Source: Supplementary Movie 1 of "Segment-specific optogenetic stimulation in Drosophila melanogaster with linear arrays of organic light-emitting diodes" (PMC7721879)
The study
The authors place restrained third-instar Drosophila larvae on organic light-emitting diodes (OLEDs), use the light to activate or inhibit sensory neurons, and film the larvae's movements.

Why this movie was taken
It belongs to the first tests, with a large OLED (4 x 4 mm) under the body from about segment A1-A2 backwards, before smaller pixels were used. The genotype is 5-40-GAL4 > UAS-GtACR2: all sensory neurons carry GtACR2, a blue-light-gated anion channel that suppresses neural activity. The larva lies dorsal side up in a water-filled PDMS channel, held by an insect pin at about A5-A6. Images are greyscale under infrared (850 nm) light; there is no fluorescent marker. The OLED (15 µW/mm2) is on for 10 s periods, marked in the video. Recording was at 25 frames per second; playback speed and scale are not given. A title card opens the file. It may hold more than one recording; image brightness can differ between recordings because infrared and camera settings were readjusted.

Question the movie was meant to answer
Does the movement of a forward-crawling larva change when its sensory neurons are inhibited by light, and if so how and when?

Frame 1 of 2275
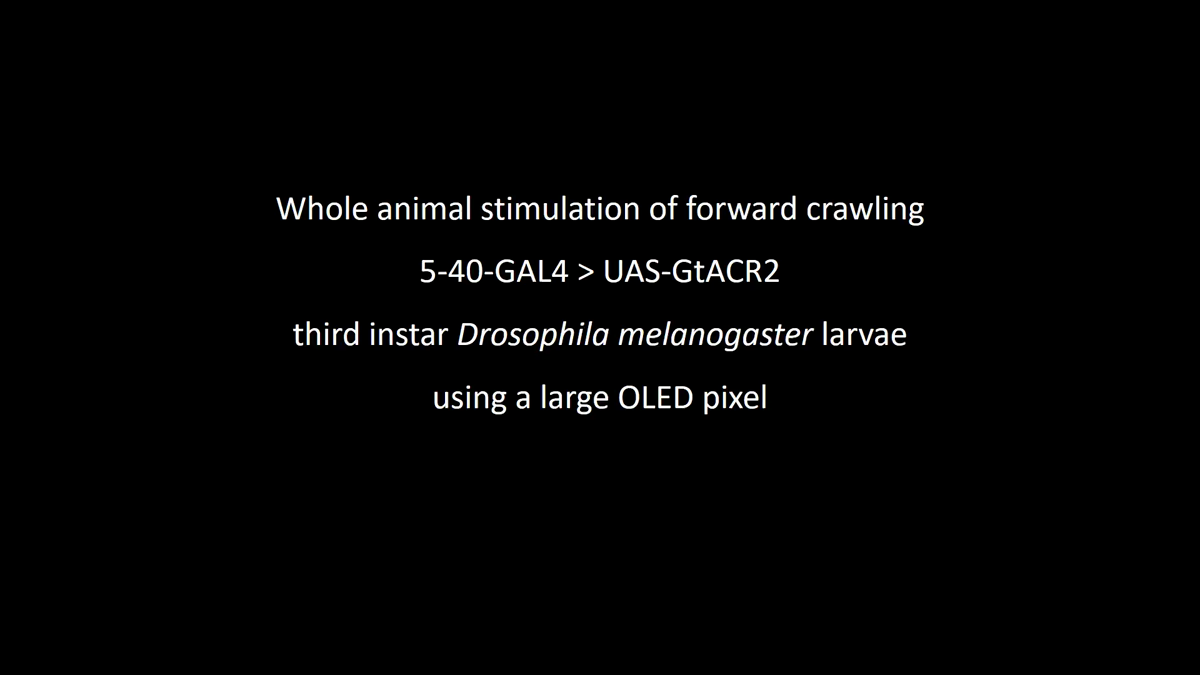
The system is the crawling circuit of a third-instar Drosophila larva: body-wall muscles repeated in each segment, motor neurons and interneurons in the ventral nerve cord, and sensory neurons whose endings lie in the body wall. From other work, forward crawling is a wave of muscle contraction that starts at the tail and passes segment by segment to the head. The central circuits can generate such waves without sensory input, but slowly; proprioceptors that report each segment's contraction normally help the wave move on quickly.

Here 5-40-GAL4 drives GtACR2 in all sensory neurons. Blue light opens this channel, and the chloride conductance holds the membrane near or below rest and shunts excitation, so the neurons should stop firing while muscles and motor neurons remain untouched. The large OLED lies beneath the abdomen, so the head and thorax are probably less affected. If feedback is needed to start or pass on waves, crawling should slow or stop soon after light onset and return after it ends. The pin prevents travel, so waves and head movements must serve as the readout.

No larva is visible yet: this frame is a title card naming forward crawling and the genotype, so it gives no evidence about the animal's state.

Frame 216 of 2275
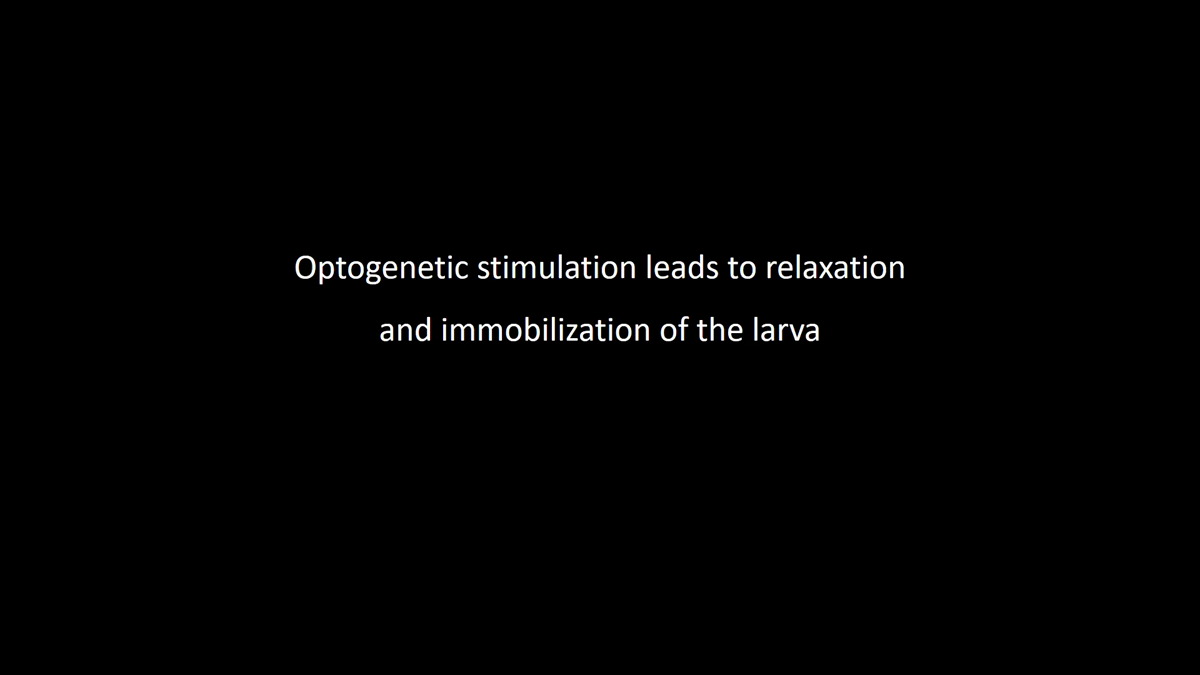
The larva still can't be assessed: this frame is a second text card, which gives the authors' conclusion that light relaxes and immobilizes the animal. That is their claim, not yet something the movie has shown.

The claim does sharpen what to look for. If silencing the sensory neurons removes excitation that the motor circuits depend on, motor neurons should fire less, so the body-wall muscles should slacken and the segments should lengthen or flatten as the waves stop. A larva that froze with its segments shortened would instead point to sustained motor drive. Relaxation would also go beyond the slowing of waves expected from losing proprioceptive timing alone, and would suggest that sensory input helps keep the motor system active. The larva's own startle response to blue light could also interrupt crawling, so stillness alone would not prove that GtACR2 is the cause; this would need control larvae without working GtACR2.

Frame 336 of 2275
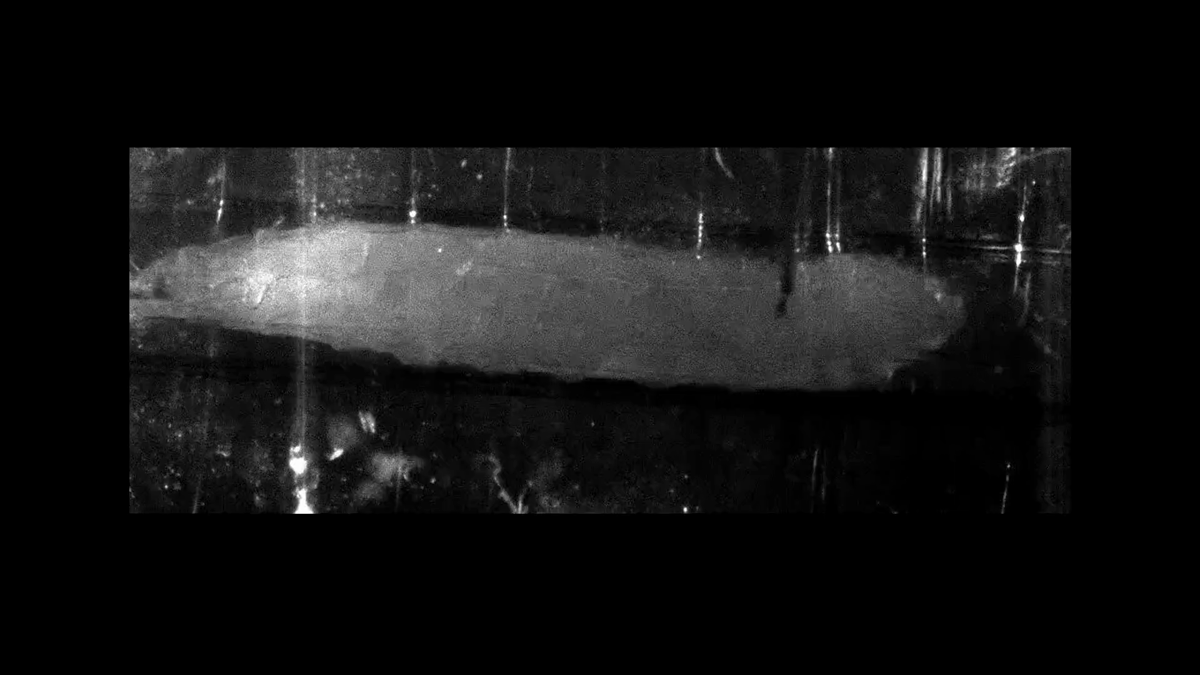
The larva now comes into view, presumably in its baseline state: no light-on mark is shown, so GtACR2 should be closed and the sensory neurons free to report stretch and contraction to the nerve cord. The body narrows at one end to a tip with a small dark structure, probably the head with its mouth hooks, and is blunt at the other, probably the tail. The pin enters nearer the blunt end, which fits A5-A6 if that end is posterior.

The body is long and fairly smooth, with only shallow folds along one flank and no obvious band of bunched segments. That could be a pause between waves or weak contraction, and a single posture cannot separate these. Elongation alone therefore cannot count as relaxation later; the test is whether waves running from tail to head stop. The brighter anterior is probably uneven infrared scatter, not neural activity.

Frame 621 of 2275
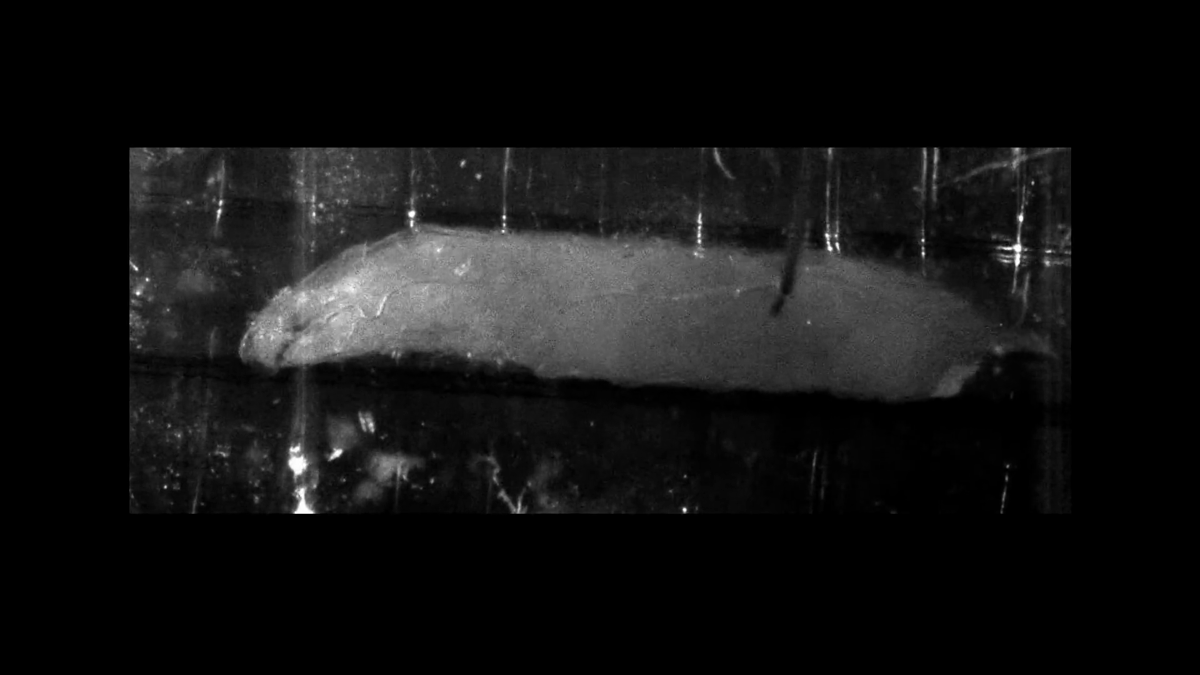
The larva is crawling in place at its baseline, and with no light-on mark its sensory neurons are presumably still signalling. The tail is pulled sharply toward the pin about once every 100 frames (near 343, 439 and 547), or every 3.5 s at 30 frames per second. Each pull comes with a far forward reach of the head, as in the freely crawling larva, where tail, gut and head advance together at the start of a stride (PMC4959844). The rear then lengthens again while the head is pulled back, as now. Shortening reaches the segments just ahead of the pin about 30 frames after those at the rear, and the segments behind the thorax about 20 frames later still. This fits waves running from tail to head, which the pin keeps from becoming travel.

The head also bends toward one flank as it retracts, then swings across, probably because thoracic muscles contract more strongly on one side, as in exploratory head sweeps. The dark mouthparts now confirm which end is the head.

The first posture, which I thought might be a pause, was the rear-contracted phase of a stride. The anterior brightening recurs in that phase, so it probably depends partly on posture.

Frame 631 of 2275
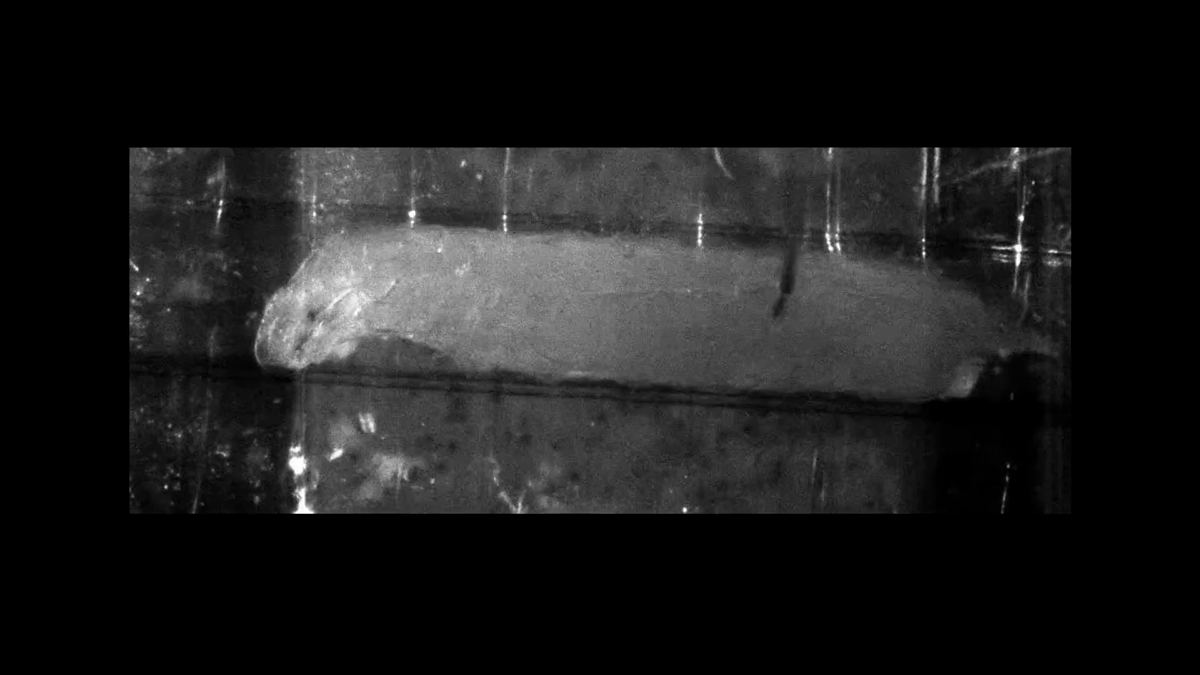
The OLED appears to switch on at the very end of this interval: the ground beneath the larva brightens abruptly, with a sharp front border, although no text mark is visible. GtACR2 should open within milliseconds and begin shunting the sensory neurons, but the posture here still belongs to the movement already under way. Before the light came on, the larva was drawing its head back and bending its thorax toward one flank, deepening the hollow there. Thoracic muscles on the concave side probably shorten more than those opposite, while the rear stays long and nearly still.

The bend is therefore not a response to light, and the body shows no clear slackening yet. Any loss of motor drive must still work through the nerve cord and the slower decay of muscle tension.

The lit border crosses the retracted head, so my earlier suggestion that the thorax is largely spared looks wrong, at least in this posture.

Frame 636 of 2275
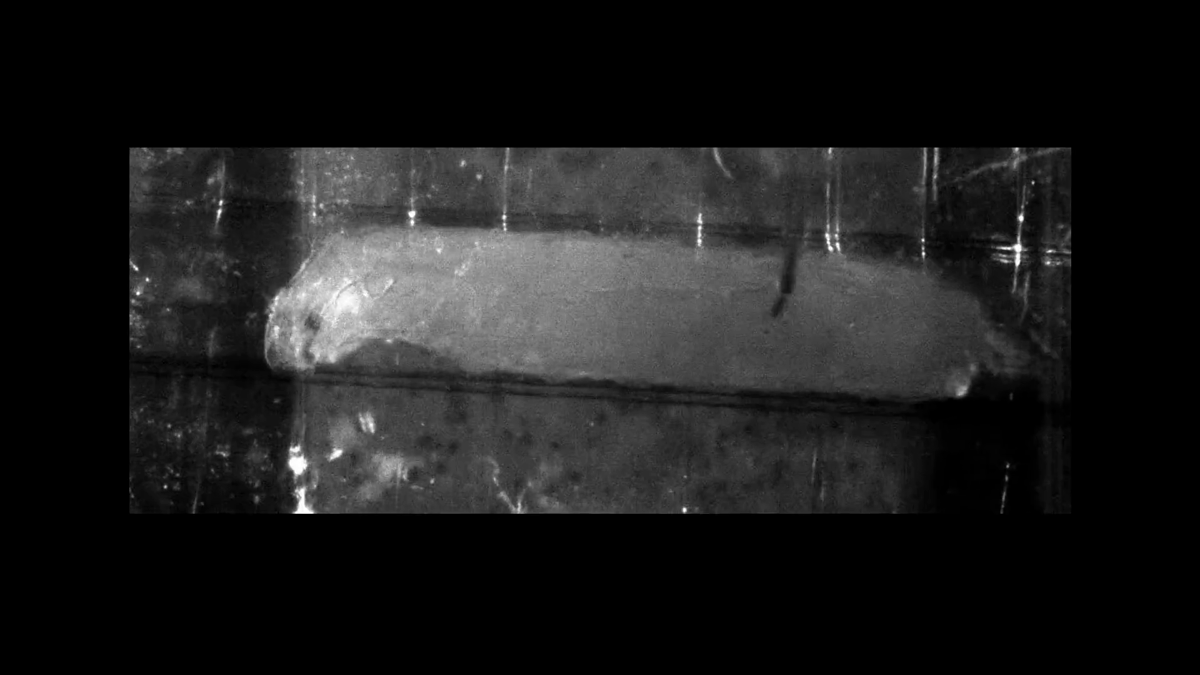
The larva begins its next stride just after the light has come on: the tail starts to draw toward the pin and its trailing tip swings in. Body-wall muscles of the hindmost segments must already be shortening. Its earlier strides started about every 3.5 s, and this one comes on time, so the motor command was probably being prepared before the sensory neurons lost their signal. GtACR2 has probably opened by now, but five frames are only about 0.2 s at 30 frames per second. Central circuits can keep driving motor neurons without sensory feedback.

The thoracic muscles are meanwhile still contracting from the previous wave: the head draws back a little further, the dark mouthparts swing to lie more nearly across the body axis, and the fold on the concave side stays deep. A startle response to blue light could add to the retraction, although the unchanged direction of movement gives no sign of a new response.

The rear is thus shortening and does not relax at first. The decisive evidence will be whether this new contraction travels forward through the abdomen.

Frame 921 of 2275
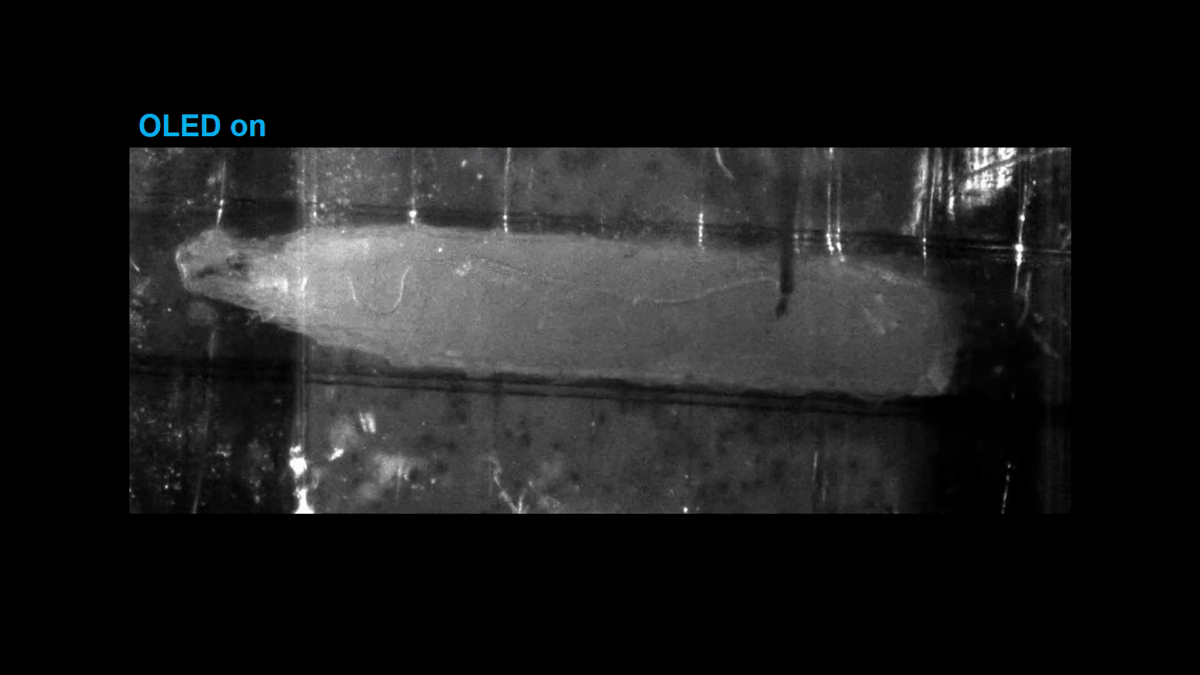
The larva starts one more stride under the light, but the contraction wave does not travel. The tail finishes drawing up within about 0.6 s of light onset (by frame 649), and the head straightens and reaches far forward by about 681. Nothing follows: no contraction band leaves the rear, and the tail is not pulled again through the rest of the interval, although its earlier rhythm would have brought two more pulls. From about 1.6 s after onset, body movement falls to about a tenth of its crawling level. With GtACR2 shunting the sensory neurons, the nerve cord probably could begin a stride but did not pass it forward, perhaps because no signal reported that the rear segments had contracted.

The reach then decays. The extended head slips back over about 3-4 s (frames 690-800), its tip rounds, and the body loses about 5% of its length. Folds at the rear smooth out, and thin internal tubes, probably tracheae, become more sinuous. Such slow, one-way creep fits falling muscle tension, although the larva stays short and nothing here records muscle activity.

A response to the blue light itself is less likely: in another recording from this study, a 5-40-GAL4 larva without the channel kept its stroke rhythm at the same light intensity.

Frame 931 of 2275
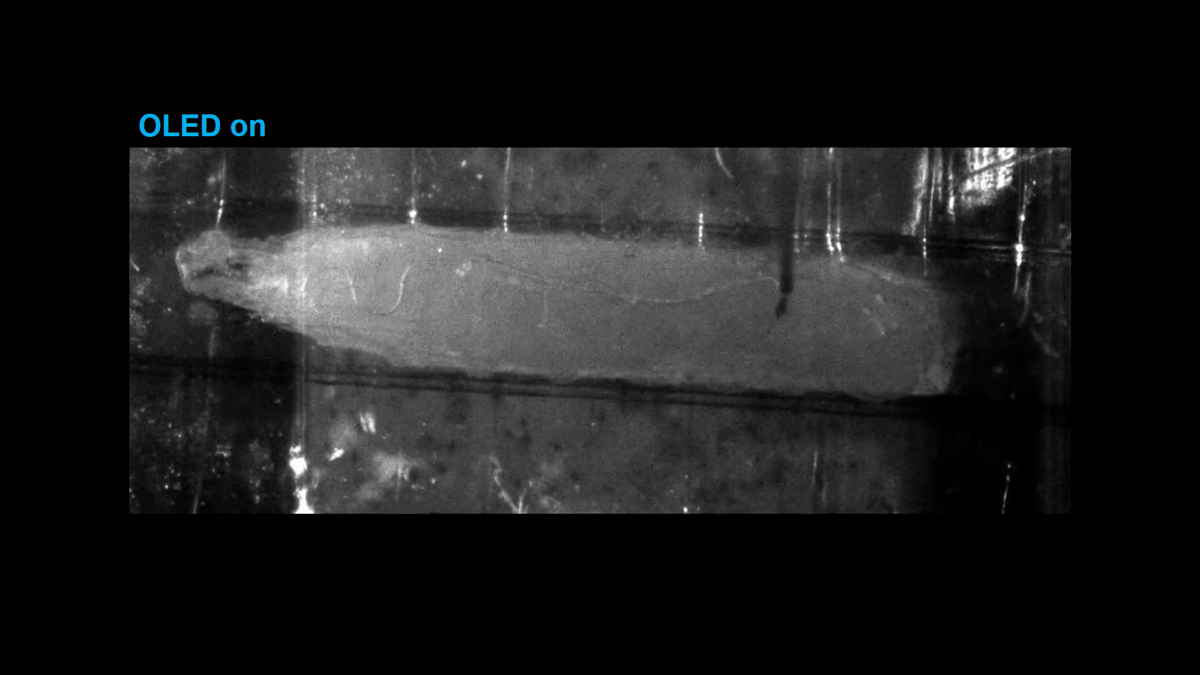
The larva stays immobile with the OLED still on. The mouthparts, thoracic outline and tail hold their places, and no contraction band enters the abdomen. The interval is only about 0.4 s if playback is real time, less than a typical stride in freely crawling larvae, so it extends the pause without adding strong evidence. Slight differences in the fine internal tubes, probably tracheae, are most likely small passive or gut-driven shifts, or simply uneven visibility, rather than body-wall contraction.

The quiet head is informative. With the body in this posture, the head and front thorax lie ahead of what seems to be the OLED's front edge, yet neither head sweeps nor retraction occur. Either scattered light silences sensory neurons there too, or losing abdominal input quiets thoracic motor circuits through the nerve cord. A light-evoked pause could also explain it. The body neither lengthens nor flattens further, so continued relaxation is not evident here.

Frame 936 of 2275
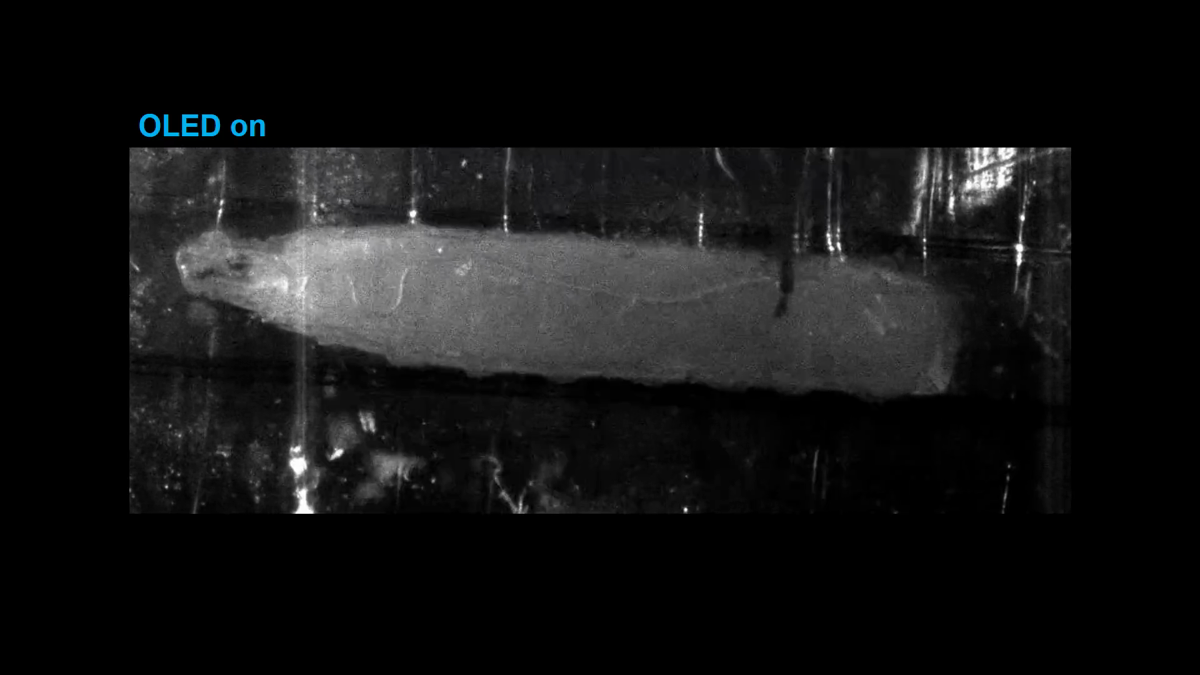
The larva stays still even though the OLED has just gone off, so its motor circuits have not yet restarted. The glow of the ground beneath the abdomen collapses within a few frames and its sharp borders vanish, while mouthparts, tail and body outline hold their places. GtACR2 should close within a fraction of a second, letting sensory neurons fire again, but the nerve cord probably needs longer to rebuild the excitation for a wave. Dimmer internal tubes reflect the lost light, not movement.

The text mark still reads "on", because it lags the light by about 8 frames. The glow lasted about 304 frames, which matches the stated 10 s if the file plays at 30 frames per second. In all that time the larva pulled its tail up once, at the start, and held that posture; its earlier rhythm would have given about three pulls. Prompt recovery of strides would favour reversible silencing, without fully excluding a light-evoked pause.

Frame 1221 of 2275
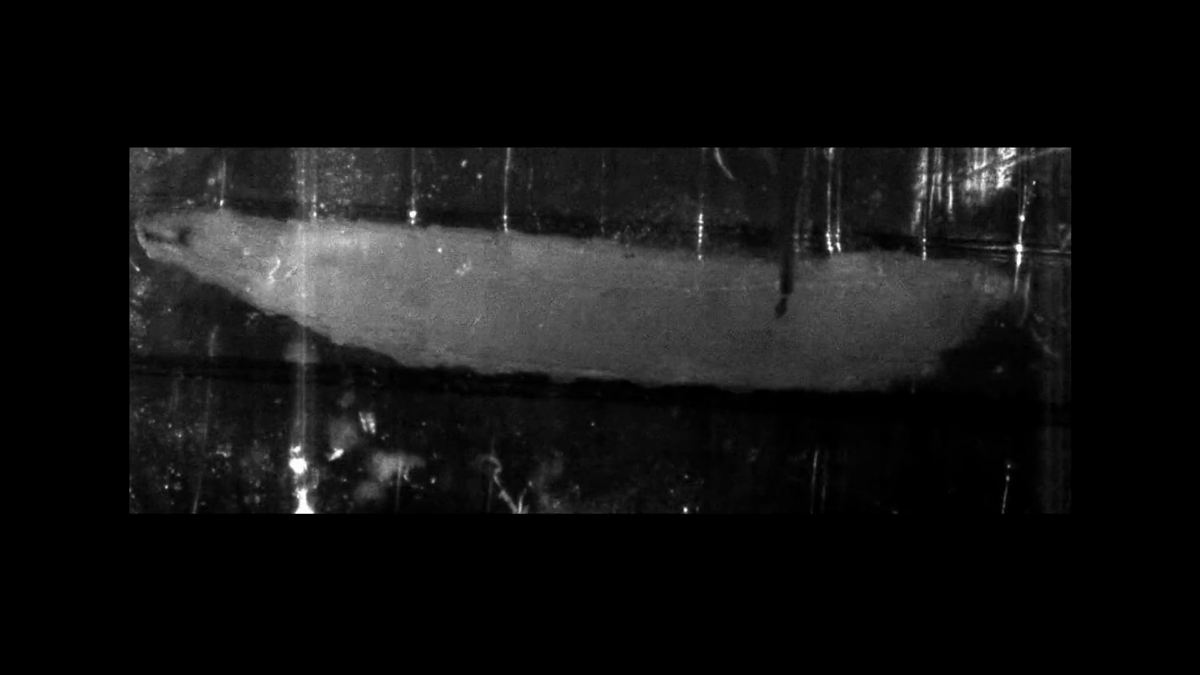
The larva moves again about 0.3 s after the light ends, so its muscles and motor circuits stayed functional through the immobile period. By frame 945 the tail is pulled further forward and the head, free of its resting point, extends well ahead. The drawn-up rear then holds for about 1.5 s before it lets go near frame 1000, and as the rear lengthens the head retracts and the thorax bends to one flank. Another full stride follows (tail pulled near 1075), with a later bend toward the other flank. Shortening again reaches the segments just ahead of the pin about 40 frames after those at the rear.

As GtACR2 closes, returning sensory input probably lets the nerve cord send on the contraction that had stayed at the rear. In earlier work, a wave halted by briefly silencing motor neurons likewise restarted where it had stopped (PMC3247229). The short delay fits reversible silencing, but the end of a light-evoked pause could look similar.

The body is now longer than it was in the light, so relaxation need not lengthen it. The larva has a hydrostatic skeleton: reaching forward probably requires contraction elsewhere to pressurize the body fluid and push the head out. A slack larva could therefore stay short, though this doesn't prove slackness.

